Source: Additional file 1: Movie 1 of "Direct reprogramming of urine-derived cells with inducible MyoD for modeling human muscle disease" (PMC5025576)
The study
The authors isolate cells from human urine and transduce them with a lentivirus carrying a tamoxifen-inducible form of the muscle transcription factor MyoD (iMyoD). Confluent cells on collagen I are overlaid with Matrigel, treated with 4-hydroxytamoxifen for 24-48 h, and then kept in hydrocortisone/dexamethasone differentiation medium for up to 35 days. The aim is to make myotubes (long, multinucleate muscle cells) in culture.

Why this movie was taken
It is part of the examination of long-term induced cultures, at about 28 or 35 days of differentiation. The exact day and cell line are not stated; the accompanying text discusses lines 2 and 11, from healthy donors. It is a single-panel transmitted-light view of living cells, apparently bright-field, with no fluorescent marker; the blue-violet tint is not a label. No stimulation is described. Frame interval, playback speed and scale are not given, and no clock or scale bar is visible in the frames supplied.

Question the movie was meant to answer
Does anything in the field move or change shape during the recording and, if so, which cells, where and in what pattern?

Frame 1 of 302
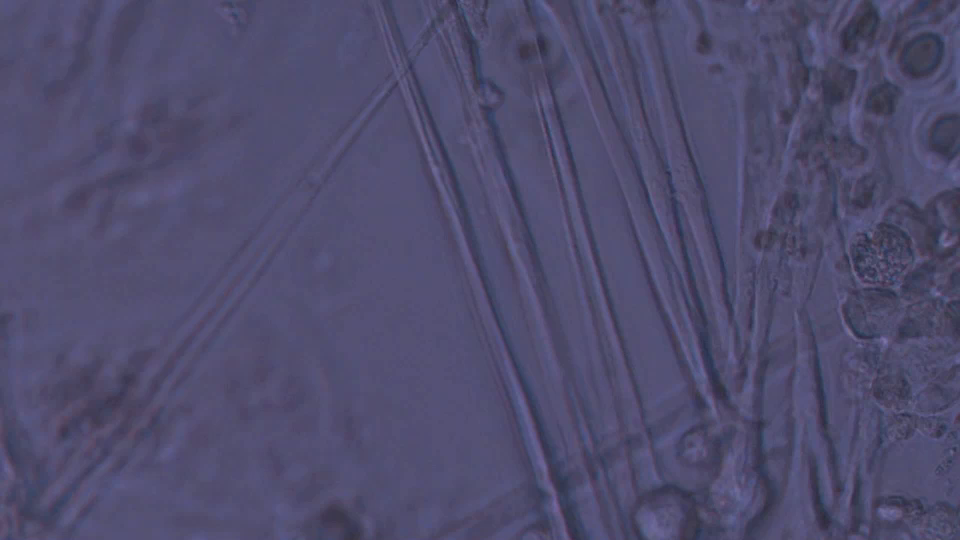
Urine-derived cells reprogrammed by iMyoD appear here as a late culture of long, thin, muscle-like cells. Tamoxifen-type ligands are known to let such MyoD fusions act in the nucleus, where they switch on muscle genes; the cells then leave the cell cycle, elongate and can fuse into myotubes. In mature myotubes, membrane depolarization releases calcium from the sarcoplasmic reticulum, and calcium lets myosin pull on actin in the sarcomeres. No nerve or stimulus is described, so the movie asks whether any cell shortens on its own, which would mean that this machinery has become functional.

For now, several slender cells run nearly parallel and remarkably straight across a mostly open space, and one pair of edges crosses them obliquely. Straightness suggests they are held taut between distant attachments, probably to matrix or other cells; several converge on a cluster near the lower end. Rounded, granular cells crowd beside the bundle, and may be unconverted, detaching or dying cells. Blurred material on the opposite side lies at another depth, consistent with a layered culture in Matrigel.

Neither striations nor nuclei can be resolved, so myotube identity rests on shape and the protocol. A single frame cannot tell resting from contracting cells.

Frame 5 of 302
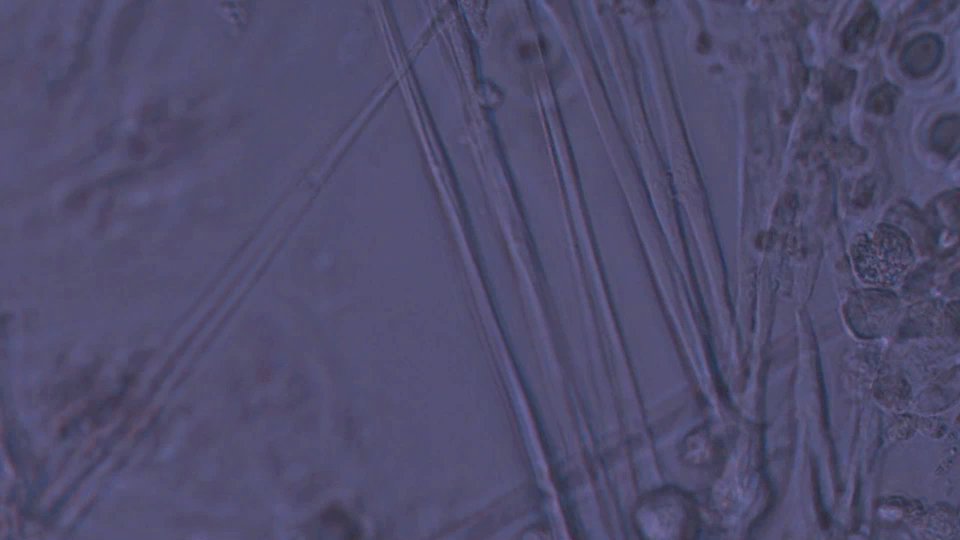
The cells meeting at the shared junction are mechanically active, and this first event looks like a release rather than a new pull. The junction holds still through frames 1-4. Then, within one frame step, the lower ends of the slender cells, the cluster where they meet and the rounded cell beside it move together by about a tenth of a long cell's width. They travel away from the open space and slightly away from the far ends of the converging cells. That is the direction expected if a cell that was already shortened lets go and its stretched attachments recoil.

The pointed cell beside the junction follows by a little over half as much, and the nearest granular cell by a small fraction. The long cell bordering the open space, the oblique pair and the more distant rounded cells hold still. A local shift that fades with distance argues against movement of the dish or a change of focus, and fits tension carried through shared attachments. In muscle, such a release follows when calcium is pumped back into the sarcoplasmic reticulum and myosin lets go of actin. One step does not yet prove a twitch, and which cell was pulling cannot be told.

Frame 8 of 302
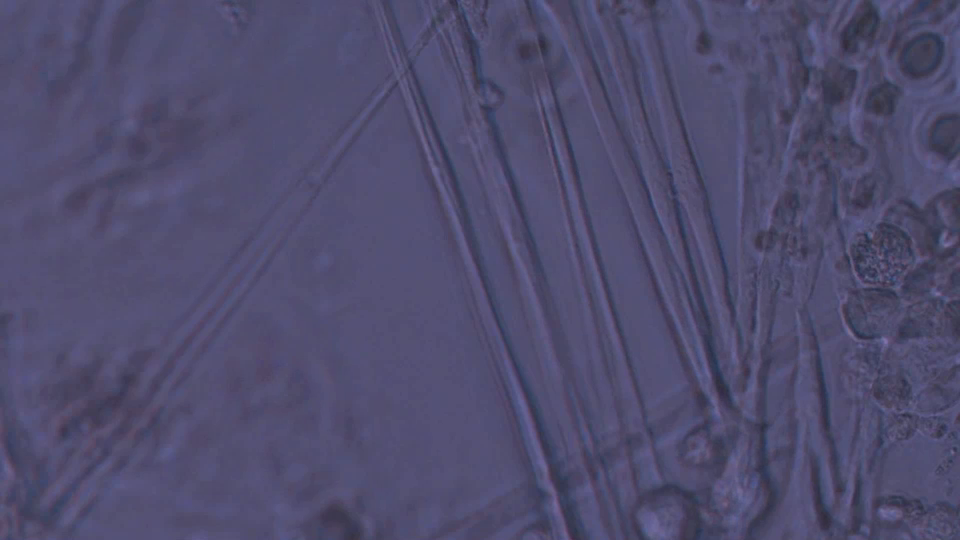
The shared junction finishes settling and then rests. After the step at frame 5 it moves once more, by only about a fiftieth of a long cell's width and in the same direction, away from the open space. The rounded cell beside it and the pointed cell settle with it. A large, fast release followed by a small remainder is what relaxing muscle under elastic load would show, as the last attached myosin heads let go and the stretched matrix reaches balance.

The junction does not go back to where it was in frames 1-4, so that earlier place was probably the contracted one and the present place is rest. The slender cells stay straight in the new position, so the release has left no slack and passive tension still holds them. The oblique pair and the granular cells away from the junction keep their places. The pause is a few frames long, and the unknown frame interval prevents giving it in seconds.

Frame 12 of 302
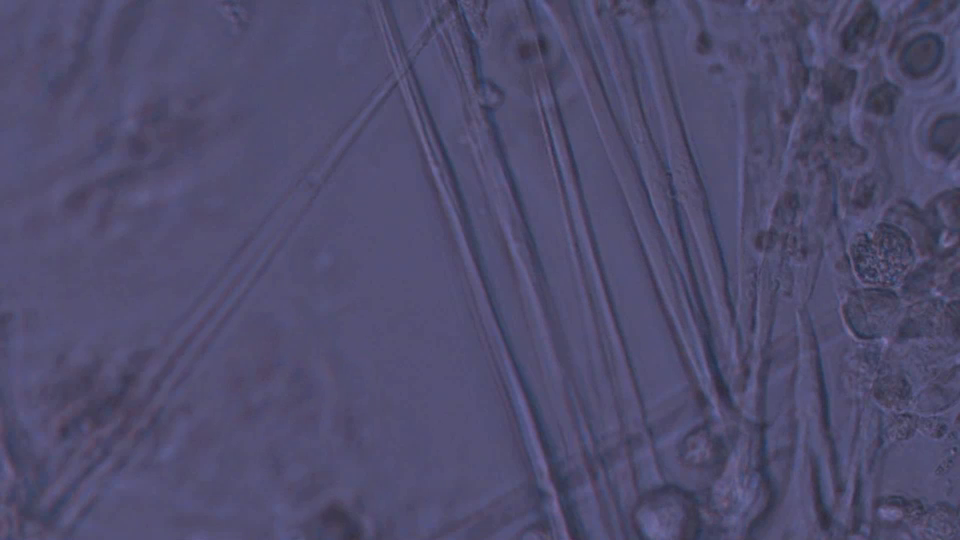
A second site of activity appears in the converging cells, this time in the part away from the junction. At frame 11 their far portions move sideways toward the open space by about a twentieth of a long cell's width, while the junction, the rounded cell beside it and the pointed cell stay at rest to within a tiny fraction of that. The earlier release was greatest around the junction, so this movement probably has a different source, perhaps a contractile cell attached at or beyond the visible far ends.

The cells stay straight over most of their length, and no cell visibly shortens. If this is muscle activation, the pull is small and taken up by tension along the cells before it reaches the junction. The long cells bordering the open space and the oblique pair do not follow, which argues against a shift of the whole culture. The movement has not yet reversed, so it could also be a slow shift of the anchorage.

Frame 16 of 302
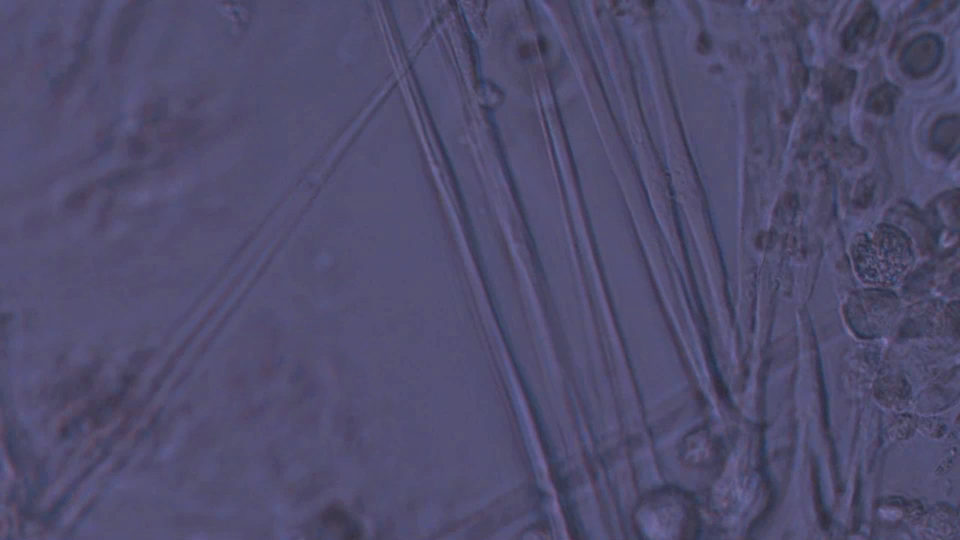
The far portions of the converging cells go on pulling, and the junction still barely responds. They move a second step toward the open space at frame 14 and hold there, so that since frame 10 they have shifted by a little under a tenth of a long cell's width. The granules along one of these cells move with them, which shows displacement of the cell body and not only a change in edge contrast. The junction, its rounded neighbour and the pointed cell creep the same way by about a fiftieth of a cell width.

A slow, stepped rise held for several frames differs from the abrupt release around the junction at frame 5. The two movements can therefore happen separately, and probably come from different contractile cells that share part of the same anchorage. The oblique pair and the long cells by the open space give no comparable sign. Striations and calcium are not visible, so muscle contraction is inferred from the local, reversible-looking movement.

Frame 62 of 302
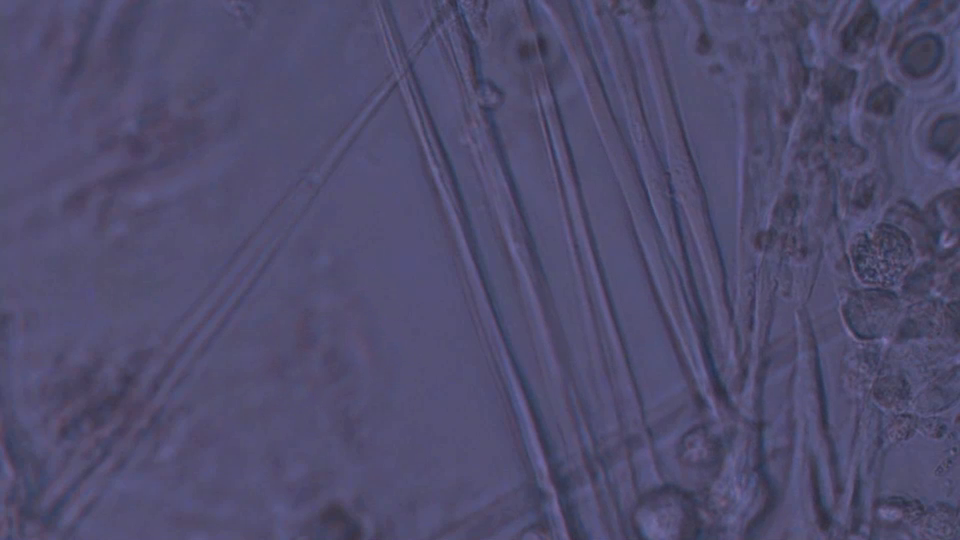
The cells at the shared junction now twitch rhythmically: contractions begin at about frames 17, 30, 45 and 61, and frame 62 falls inside the fourth. Each time, the junction, its rounded neighbour and the adjoining parts of the converging cells jerk toward the open space and slightly toward the cells' far ends, usually in one to three frames. They hold for a few frames, then return more slowly to the same resting place. Fast rise, slower fall and full recovery are the signature of muscle twitches, in which calcium release engages myosin and calcium reuptake frees it.

The second source, in the far portions of the converging cells, joins strongly from about frame 32 and again at 45. In those beats the junction travels about a fifth of a long cell's width, against about a tenth in the beats at 17 and 61. The pointed cell is dragged by about half as much, and neighbouring long cells and the nearest granular cell by less. The oblique pair does not move with the beat.

The out-of-focus material in the open space behaves differently: it slides steadily toward the bundle without recoil, as loosely held cells or debris would in slow flow.

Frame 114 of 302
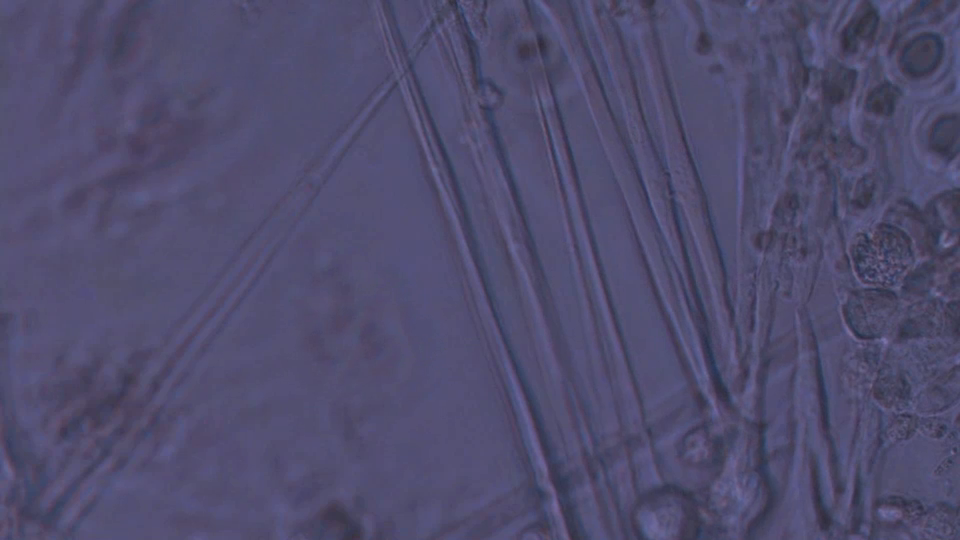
The junction goes on beating, with twitches starting at about frames 76, 92 and 107, each 15-16 frames after the last. After each, the junction returns to its resting place, and at frame 114 it has mostly relaxed. So steady a rhythm, with no stimulus described, suggests that one myotube fires spontaneously and drags what is attached to it. In cultured rat myotubes, spontaneous action potentials accompany contraction (PMC5095645); here the electrical cause is inferred.

The beats differ in reach. At 76 and 92 the far portions of the converging cells stay almost still while the junction moves by about a tenth of a long cell's width. At 107 the far portions are pulled as well, the junction moves by about a sixth, and the far portions relax more slowly than the junction. This supports two contractile sources, one beating regularly and one joining only sometimes. The oblique pair shows no beat.

The out-of-focus material keeps sliding toward the bundle at an even rate, about half a long cell's width per beat. One-way travel past twitching cells makes passive drift likely, and shows that the beat does not noticeably pull this material.

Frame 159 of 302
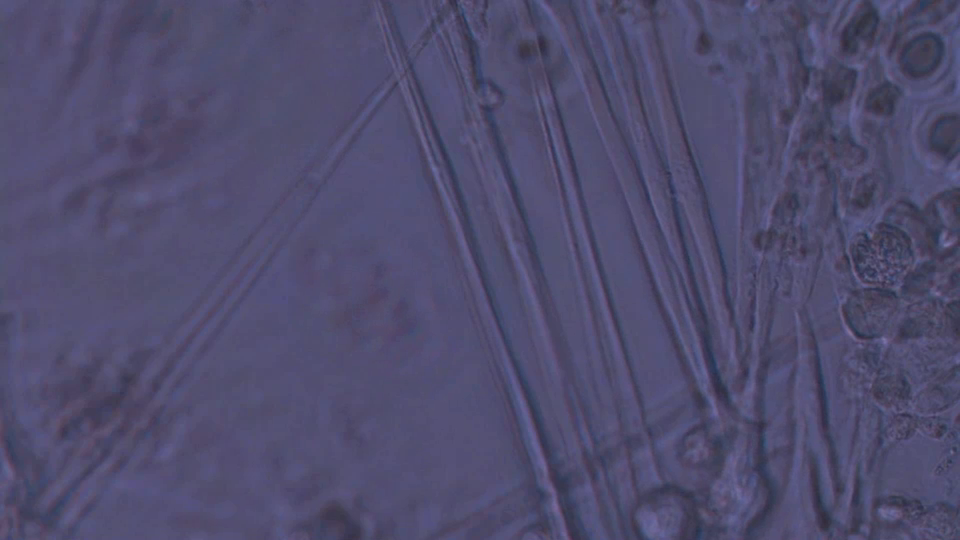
The junction keeps its rhythm through three more twitches, beginning at about frames 124, 138 and 154, and is still displaced by the last of these at frame 159. Each carries the junction, its rounded neighbour and the near parts of the converging cells toward the open space by about an eighth of a long cell's width, then lets them return. The twitches are of similar size and none leaves slack or lasting shortening, so the contractile cell recovers fully between beats and its anchorages hold.

The second source is silent here: the far portions of the converging cells hardly move in any of the three beats, apart from a slow residual settling early on. The beat at the junction therefore does not depend on it. The pointed cell follows every twitch by more than half the junction's travel, most simply as a passive neighbour. The beat at 138 rises in two steps, possibly because activation was uneven. The oblique pair's edges flicker, but its knot does not move with the beat.

The out-of-focus material continues its even, one-way slide toward the bundle, with no recoil in time with the twitches.

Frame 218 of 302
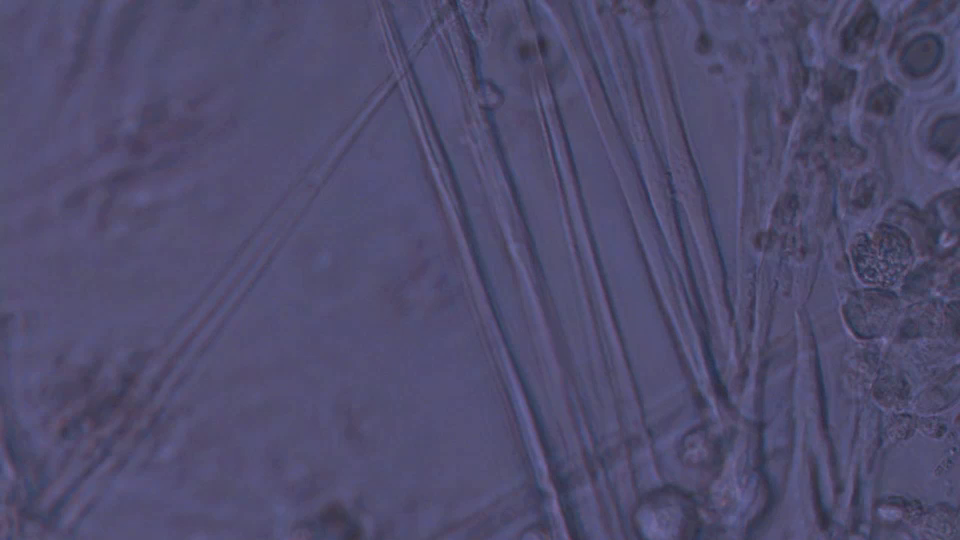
The junction beats four more times, starting at about frames 169, 185, 200 and 215, and is still displaced at frame 218. The intervals stay at 15-16 frames and each pull is about an eighth of a long cell's width, or slightly less. This constancy suggests a stable spontaneous rhythm with no fatigue visible over these beats. The second source, in the far portions of the converging cells, stays silent throughout, so the regular beat is carried by the cells around the junction alone.

The granular cell nearest the bundle is tugged as a whole by about a fortieth of a cell width in each twitch. This shift explains most of the changed look of its granules near frame 218; once allowed for, they are no more altered than at other times. The cell is therefore probably a passive passenger, linked to the beating cells through matrix or contacts. The oblique pair still shows no beat.

The out-of-focus material keeps sliding and is now close to the first long cell, with unchanged contrast. The small bright spot between the material and the pair has not moved since the movie began, so it is a separate, fixed object.

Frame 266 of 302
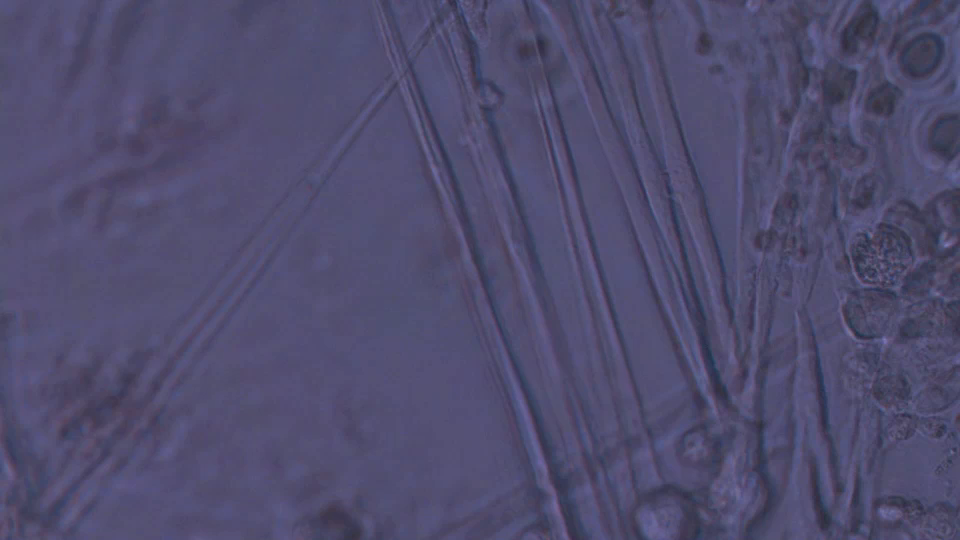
The second contractile source wakes again, so the two can now be told apart. From about frame 223 the far portions of the converging cells are pulled toward the open space while the junction stays at rest; the junction's own twitch follows at about 231, on its usual schedule. At 245 both act together and the junction moves by about a sixth of a long cell's width. At 259 the junction twitches first, and the far portions reach their main pull about three frames later, adding to it. At frame 266 the junction is still only partly relaxed.

Two probable myotubes, or groups of them, therefore share these attachments but need not fire together. When they do, a pull passing through the tissue could trigger the second cell, or the cells could be electrically coupled; chance timing is also possible. The small round body among the slender cells is nudged in the stronger beats, and the first long cell by only about a fiftieth of its width. The oblique pair shows no beat.

The out-of-focus material continues its slide and now overlies the edge of the first long cell. That cell does not bend as it arrives, so the material probably passes at another depth.

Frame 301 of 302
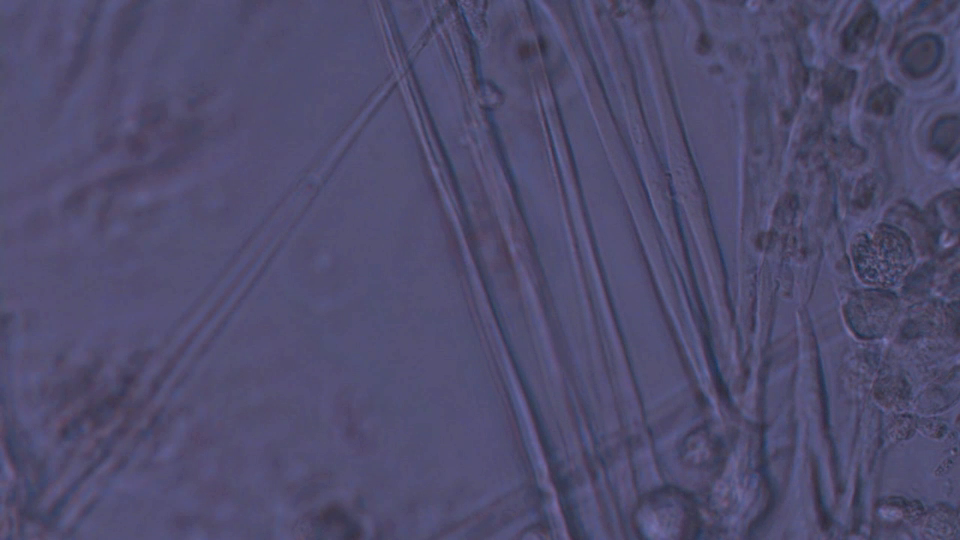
The junction is still beating as the movie ends, with twitches starting at about frames 275 and 290, and by frame 301 it has returned close to rest. The beat at 275 moves the junction by about a tenth of a long cell's width and leaves the far portions of the converging cells out. At 290 the junction twitches first and the far portions follow about three frames later, relaxing more slowly. The same sequence occurred in the previous strong beat, which again suggests that the first contraction may trigger the second.

These cells end on the same anchorages and near the same resting place, so repeated twitching has caused no visible detachment or lasting shortening. Rhythmic, local and fully reversible contraction without a described stimulus is good functional evidence that some cells here are contracting muscle cells. Striations remain unresolved, so sarcomeres are inferred. The oblique pair never joins the beat.

The out-of-focus material has passed the first long cell and now overlies the space between it and the next. Its steady one-way travel, unlike the to-and-fro of the junction, marks it as loose cells or debris at another depth.

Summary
IMyoD-converted urine cells here contain spontaneously twitching, probably muscle cells. The movie opens during a contraction that releases at frame 5. The shared junction of the slender cells then twitches 19 times, starting at about frames 17, 30, 45, 61, 76, 92, 107, 124, 138, 154, 169, 185, 200, 215, 231, 245, 259, 275 and 290: one beat every 15.2 ± 1.0 frames (mean ± SD, range 13-17). Onsets are read to within two or three frames, because neighbouring frames are often near repeats.

Each twitch carries the junction and its neighbours toward the open space, usually in one to three frames, and they return more slowly to nearly the same place. Travel is about a tenth to an eighth of a long cell's width, and up to a fifth when a second source joins. That source moves the far portions of the converging cells about eight times (from frames 11, 32, 45, 107, 223, 245, 262 and 293). It acts separately at 11 and 223 and is silent from about 120 to 222.

Out-of-focus material drifts one way at an even rate throughout, about half a cell width per beat, without recoil. The supplied kymograph samples only part of its path.

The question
Yes. Cells around the shared junction move rhythmically and reversibly, and the far portions of the converging cells move intermittently. The pointed cell, neighbouring long cells and nearest granular cell follow with smaller shifts that fade with distance, probably passively. The oblique pair and distant rounded cells show no beat, so dish movement or focus cannot explain it. Other human pluripotent-cell-derived myotubes also contract spontaneously in culture (PMC5760720), whereas primary human myotubes without nerves typically do not (PMC7909653). Most of the measured movement is sideways, so the frames do not show which cell shortens. Beats per second cannot be given without the frame interval.

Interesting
1. Two contractile sources share one set of attachments. Six of the second source's eight activations begin within about three frames after a junction twitch starts, where chance would give about two. Stretch or electrical coupling could link them. Two separate activations make independence clear, but the link rests on few events. Dual-cell calcium imaging, a gap-junction blocker, or stretching one cell would test it.

2. The junction rhythm is regular without a described stimulus, suggesting one spontaneously firing myotube. The rhythm is clear; its origin is a guess. Calcium or voltage imaging with tetrodotoxin, and the myosin inhibitors blebbistatin or BTS, would separate electrical pacing from other causes.

3. The junction works like a shared, tendon-like anchorage: the pointed cell and nearest granular cell move in step with it. The coupled movement is clear, its material is unknown. Staining for vinculin and laminin, or cutting one cell with a laser, would test it. The granular cells' identity also remains open; staining for MyoD, myosin heavy chain and cleaved caspase-3 would help.

